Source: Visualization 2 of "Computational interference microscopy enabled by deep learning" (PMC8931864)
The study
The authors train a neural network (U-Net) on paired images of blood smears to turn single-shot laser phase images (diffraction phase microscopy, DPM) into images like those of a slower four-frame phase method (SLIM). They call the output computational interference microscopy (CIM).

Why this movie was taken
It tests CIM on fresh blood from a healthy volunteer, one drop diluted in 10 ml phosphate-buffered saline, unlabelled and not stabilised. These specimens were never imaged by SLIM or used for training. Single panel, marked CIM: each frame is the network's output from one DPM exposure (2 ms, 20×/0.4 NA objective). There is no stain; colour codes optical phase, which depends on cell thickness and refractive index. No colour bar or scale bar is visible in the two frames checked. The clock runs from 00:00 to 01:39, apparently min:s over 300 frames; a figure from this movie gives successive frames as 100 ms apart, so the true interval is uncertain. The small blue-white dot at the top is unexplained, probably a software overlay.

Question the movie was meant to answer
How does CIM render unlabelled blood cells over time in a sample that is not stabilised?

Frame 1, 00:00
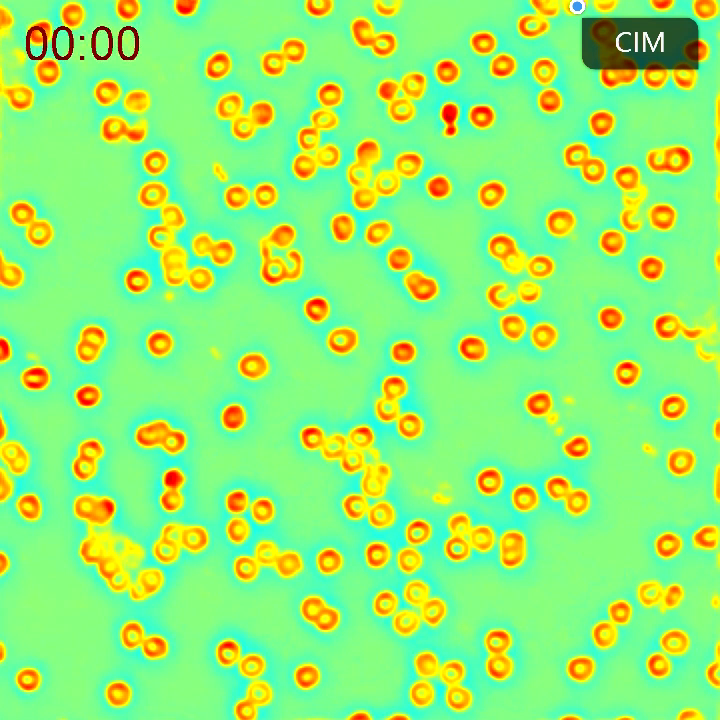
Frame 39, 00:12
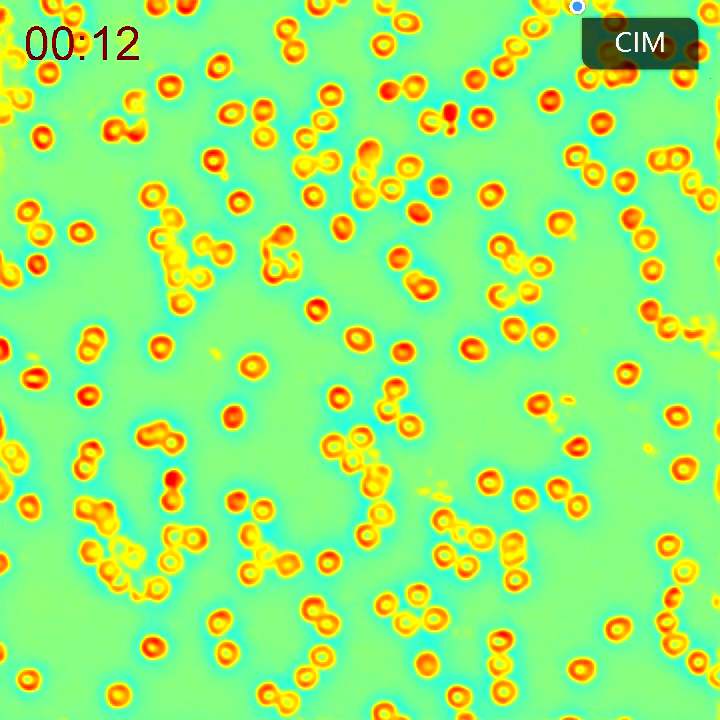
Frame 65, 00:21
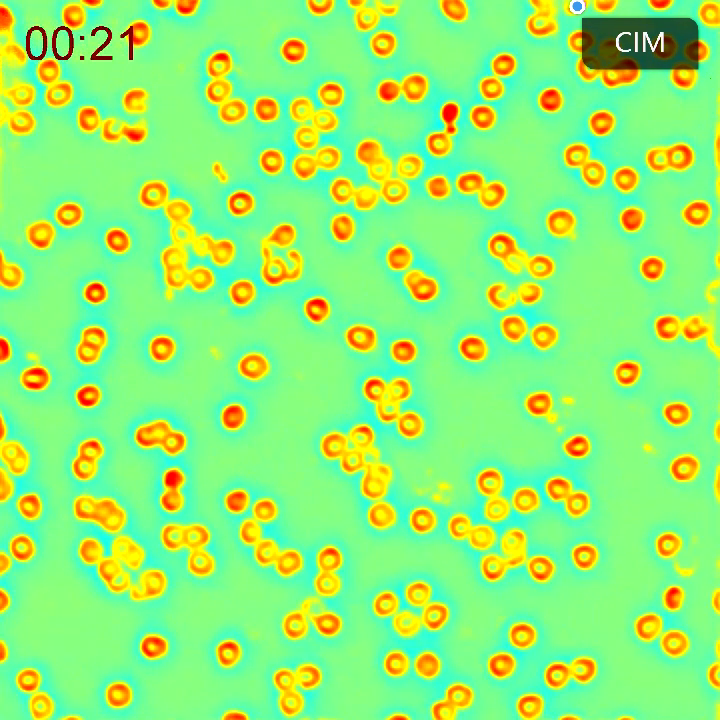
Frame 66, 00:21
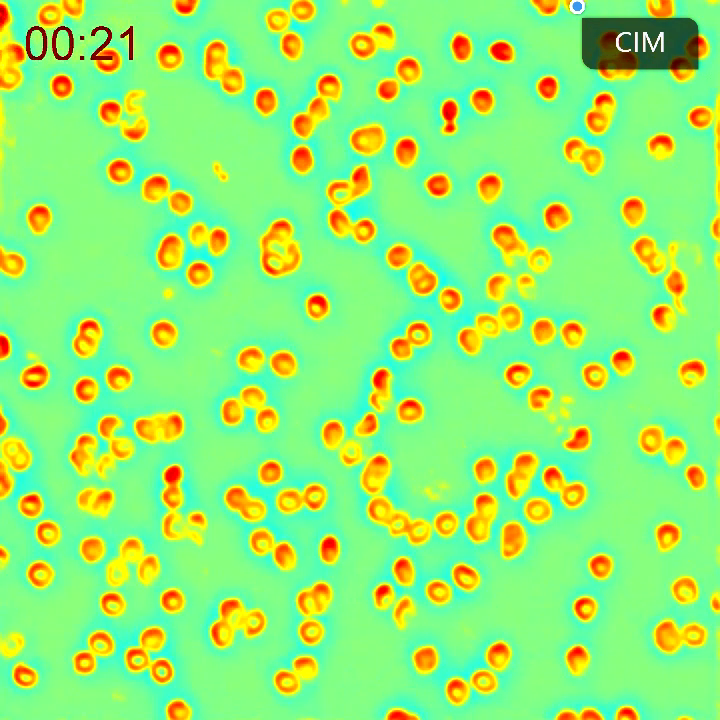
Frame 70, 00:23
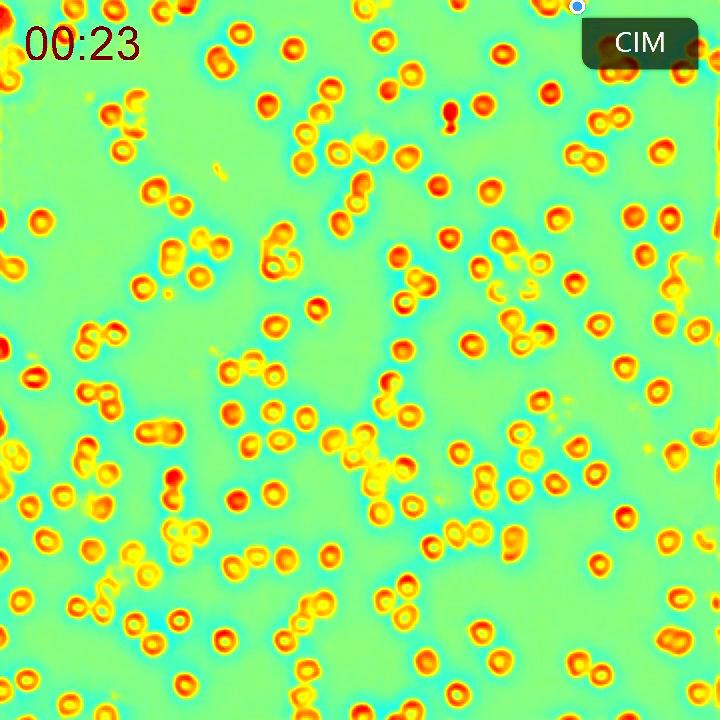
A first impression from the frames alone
Overlapping pairs appear to survive surges that scatter edge-to-edge groups. Seen: edge-to-edge chains and groups break up at 00:21, 01:33 and 01:36-01:37. An overlapping double body beside the central cluster is present at the start, after each surge and at the end. Its long axis tilts after the first surge and is near its original orientation late on. A second pair, formed around 01:16, is also still at its site after both late surges. Inference: face contact over a larger area may hold better than rim contact, as in a partial rouleau, or both members may be bound to glass. The notes treat cell-cell contacts as generally weak, so this would be a stronger class of contact.

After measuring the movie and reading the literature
Long-settled blood cells mostly survive flow surges
Overlapping pairs of red cells do often stay put when sudden flow sweeps other cells away, but lone cells that have sat on one spot for a long time also mostly stay (47 of 60 and 36 of 41), so sticking to the glass is the likelier main reason and a small extra hold from overlap is neither shown nor excluded.

What cannot be settled comes first: this movie has no controlled flow, no height information and no overlapping pair tracked while drifting free of the glass. It cannot separate a bond between cells from attachment to the glass.

The pairs that the reader saw are there. Pair A is two-lobed at the start, after each surge and at the end, though passing cells hide it just before the first surge. It tilts, and its length changes from 39 to 47 pixels and back to about 42. Pair B formed when a drifting cell met a resident one at about frame 216 and slid from 28 to 16 pixels' separation; it outlasted both late surges.

The raw census also leans the reader's way. Among pairs in place for 20 frames, overlapping pairs survived 7/8 and 7/7 times, edge-only pairs 10/31 and 19/39. Other scorings lean the same way but are mostly not significant.

However, time already spent at a site is a strong predictor on its own. In the first surge, long-resident cells stayed 47/60 if isolated, 29/39 in edge contact and 12/15 if overlapping; recent arrivals stayed 2/35, 2/21 and 1/4. In the second, cells resident for 200 frames stayed 36/41, 26/30 and 9/9. The isolated cells have no partner, so their hold cannot come from a neighbour. Retained cells of all classes shift by similar amounts. An overlapping pair seen at frames 283-290 was gone from its site at 291.

My reading, at about 70%, is that glass attachment is the main reason. That cause is inferred; only persistence and stretching are seen.

Several numbers go against it. Over both late surges, overlapping pairs resident for 50 frames survived 6/7 against 6/26 for edge-only pairs (p=0.005), falling to 3/3 against 6/15 at 200 frames. Logistic coefficients for overlap stay positive after residence. My hand calculation from a check, stratified by residence, gives an odds ratio near 2.3 with p about 0.10. The pairs come from only about 6-8 repeated structures, so a modest extra hold is neither shown nor excluded.

The source paper uses the movie to show fast imaging; Fig. 8 marks only moving cells, and the parts read do not discuss attachment. The nearest work opened measures how overlap and contact time affect separation of free pairs in plasma. The other movie has no surge in the frames viewed. A non-stick surface under stepped flow, with and without fibrinogen, would decide.

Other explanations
A. Overlap adds real hold beyond glass binding (about 20%, as a sizeable contribution). For: direction of every scoring; residual odds ratio about 2.3; pair B slid from rim contact to overlap and survived. Against: p about 0.10 after residence; 3/3 v 11/15 at 200 frames; recently formed overlapping pair lost. Needs free or controlled-shear pairs; cannot be run here.

B. Selection or shelter (about 8%). Overlap may be possible only over a firmly bound cell, or a partner may be shielded from flow. It would give the same residual. Height and local flow are not measured, so untested.

C. Partner replacement at the same site (about 2% for pair B; open for pair A at S1). The lobes relax smoothly at 282-286, but the frame gap across the surge prevents proof.

D. Imaging artefact (under 1%). The paper says overlap phase can be too low; that changes lobe brightness, not persistence of an outline.

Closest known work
Nearest, opened in passages: PMC6953084. Optical tweezers on red-cell pairs in plasma; separation is harder after longer contact and depends on initial overlap area. Same: overlap and time matter. Differs: free pairs in plasma, measured force, no glass. Left as new here: only a small, unconfirmed residual advantage of overlap in glass-bound cells in very dilute blood.

PMC9763627, opened in passages: doublets form by contact, sliding and creep in plasma; it says pairs in PBS with only fibrinogen and albumin did not slide. Same: pair B's slide. Differs: here plasma is highly diluted and the resident cell is stuck.

PMC7602533, opened in passages: aggregation force and fibrinogen by tweezers. No surge on glass.

Not opened, abstracts only: PMC5554189 (rouleau contact shapes); PMC13597639 (vesicles adhered in shear flow).

That red cells stick to bare glass in protein-poor saline is established knowledge; searches 23, 28, 33 and 38 did not return an open paper that shows it, so I cite none.

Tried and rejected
Strict immediate scoring under-counts stuck cells because they stretch 5-9 px; its numbers are reported but not preferred. The last column of a check gives the chance that all overlapping pairs survive independently; it was not used where 6/7 or 7/8 survived. Body segmentation fails when neighbours merge (pair A at f48, second single cell at f66-70). Free-cell displacement at the surges could not be matched (12-20 of 63-76 cells), so no shear is given. A check found 25 drifting touching pairs: 24 edge-only and 1 scored as overlapping, which on viewing looks edge-touching; the tracker could miss overlapping pairs, so their absence is weak evidence. A first logistic fit crashed and was rerun. The very red two-lobed object near (449,112) was excluded from the a check and 35 tables. A frame-by-frame human score of all pairs, and deduplication by structure, were not done.

